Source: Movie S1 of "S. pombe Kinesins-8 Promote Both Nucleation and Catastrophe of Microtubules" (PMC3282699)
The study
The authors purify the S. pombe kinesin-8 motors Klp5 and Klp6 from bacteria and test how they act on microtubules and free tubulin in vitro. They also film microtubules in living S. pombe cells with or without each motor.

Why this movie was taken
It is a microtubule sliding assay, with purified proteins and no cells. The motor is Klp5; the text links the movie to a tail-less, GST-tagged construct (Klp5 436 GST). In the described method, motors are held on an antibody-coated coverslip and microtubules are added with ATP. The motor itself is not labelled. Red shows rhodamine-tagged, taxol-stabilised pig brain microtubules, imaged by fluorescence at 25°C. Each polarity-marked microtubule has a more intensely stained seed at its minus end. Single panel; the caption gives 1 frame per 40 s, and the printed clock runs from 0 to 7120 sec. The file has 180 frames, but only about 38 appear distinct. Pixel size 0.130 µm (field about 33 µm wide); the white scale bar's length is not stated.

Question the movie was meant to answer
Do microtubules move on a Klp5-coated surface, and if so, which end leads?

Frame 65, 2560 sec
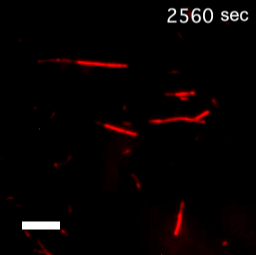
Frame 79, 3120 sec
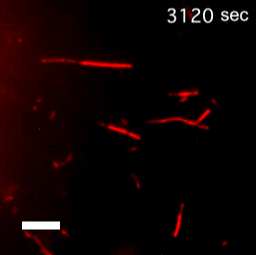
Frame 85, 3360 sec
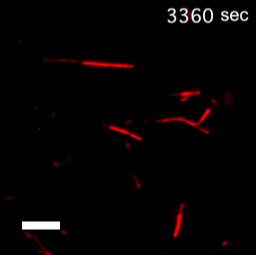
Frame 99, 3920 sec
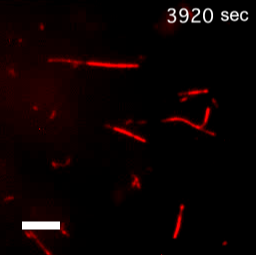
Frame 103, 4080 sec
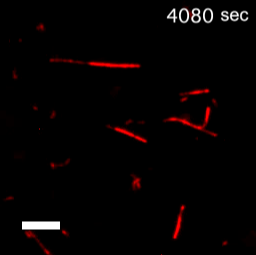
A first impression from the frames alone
The seeded microtubule glides round a bend of roughly 90 degrees or more, about a micrometre across, that stays in place without breaking. Seen: the seeded arm first points roughly along the pair. Over about 3000 sec it swings until it lies across it, and the base forms a hook by about 5040 sec. After about 5440 sec the junction hardly moves, while the visible arm lengthens by roughly 1 µm and the seed advances along its own axis. The lattice therefore appears to pass through a bend fixed to the surface. Known: microtubules are stiff, with persistence lengths near millimetres, so a bend this tight is energetically costly. Inference: surface motors, or bridges to the partner microtubule, hold the path and make each new part of the lattice follow it. Kinesin-8 binding could also soften or curve the lattice, but nothing here tests that. The base may instead simply be hinged or broken at the junction.

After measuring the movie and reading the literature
Microtubule slides around a tight fixed bend
In one event on a surface coated with the motor Klp5, a microtubule leaving a bundle keeps sliding round a turn of about 120 degrees that stays in one place, and one microtubule on the related motor Klp6 also slides through a fixed tight bend; what holds the bend was not tested.

What is not shown comes first. Nothing here tests what holds the bend: the motors are unlabelled and no kinesin-1 control exists. That the lattice never breaks is not proven, and the radius is only bracketed. The evidence is 1 event in Movie S1, among about five clearly seeded microtubules, and 1 event in Movie S2.

Microtubules are stiff, so gliding round a corner is worth checking. In S1 a parallel bundle forks at its leading end, and the branch with the bright seed swings until it points across the bundle. The turn rises from 30 to about 118 degrees by frame 123. From frame 137 the sharpest point holds still to within 0.1 um, with fixed specks ruling out drift, while its distance from the tip grows from 3.1 to 4.5 um, at the tip's own speed. The arm lengthens as the bundle shortens, and a bright mark leaves the bend and travels up the arm. An arm that ended at a hinge would do none of this. The lattice straightens afterwards.

Some measurements are less tidy. The rear of the bundle moves faster than the tip, and the total contour shrinks by about 0.3 um late on, so the rear end may belong to the partner. The mark's distance from the tip settles only from frame 155. The fitted radius, about 0.6 um, comes from tracing that reads a sharp kink as 0.43-0.45 um.

Behind 3.1 um from the tip the arm dims, while the partner brightens at a matching place. That could be a partial break. A direct test weakens it: the dim strand is well above background and about as bright as the dimmer parts of a lone microtubule tail.

In S2, on Klp6, one lone microtubule has a similar bend. Its speckle pattern stays fixed to its trailing end while the bend moves 2.5 um along the lattice, almost still on the glass. In that case neither a partner nor Klp5 is needed. The simplest reading, inferred, is ordinary gliding: rear motors push, the front lags and buckles, and motors hold the path. In S1, cross-bridges to the partner may also contribute, since this Klp5 construct bundles microtubules.

The source paper uses the movie for direction; none of the passages or figures opened shows bends. Tight bends survived in gliding are known for kinesin-1. What is left is a kinesin-8 example, in two events. Durations should not be quoted, because the printed clock looks stretched.

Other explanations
(a) Local cross-bridges to the partner hold the S1 bend, rather than surface motors. For: fork sits on the partner; Klp5-436GST bundles. Against: S2 needs no partner. Not separable in S1; about 10% as the main cause.
(b) Partial break or filament exchange at the bend, part of the lattice continuing along the partner. For: matching brightness steps in arm and partner at the fork; breaking rises with curvature on kinesin-1. Against: the strand persists and its brightness is in or just below the range of a single tail, whose labelling is itself uneven. About 12%; it could coexist with gliding round the bend.
(c) Lengthwise splitting of one microtubule, as on kinesin-1. For: sudden fork; each branch dimmer than the bundle. Against: bundle 500-657 versus a single tail's 159-344 in the same window; seed stays in one branch; front ends about 0.75 um apart; published fragments last about 30 s and curl at 0.23 um. Display clipping makes intensities non-linear. About 5%.
(d) Arm hinged or ended at the junction throughout: contradicted by arm growth and the moving mark. About 2%.
(e) Kinesin-8-specific lattice softening: untested; the lattice recovers. About 3%.

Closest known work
Nearest: PMC9719553 (opened): taxol microtubules gliding on kinesin-1; many unpinned ones reach curvature above 0.5 per um without breaking, pinned ones break often. Same: tight bending survived while gliding. What is left as new: a kinesin-8 surface, and the lattice followed through a bend fixed in place, in 2 events only.
PMC8866476 (opened): simulation in which gliding microtubules follow the leading tip's trajectory; same proposed mechanism, gentle curvature, kinesin-1.
PMC5175155 (opened): kinesin-1 splits microtubules lengthwise; forked picture similar, lifetime and radius differ. It cites Amos & Amos 1991 on bending of sliding microtubules, which I could not open.
PMC13159159 (opened): anchored microtubules buckled by kinesin; in some, high-curvature regions travel, and they break.
PMC10505170 (opened): sinuous gliding of mixed-isotype microtubules; different cause.

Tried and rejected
Stage drift: rejected with fixed specks. Duplicate frames: only distinct images used. Printed clock versus image index: position residuals do not separate them (1.33 vs 1.34 px); only the speed comparison with Table 1 suggests a stretched clock. Width of the reference seed: wrong rows, discarded. First background test beside the arm overlapped the bundle, replaced by a check. Reference-tail values in a check contaminated at some frames; replaced by the traced tail in a check (its 90th percentiles at late frames include a bright spot or the seed edge). Radii below about 0.45 um cannot be resolved. The bright blob over the bundle at frames 99-117 moves independently of the lattice and looks like out-of-focus debris.

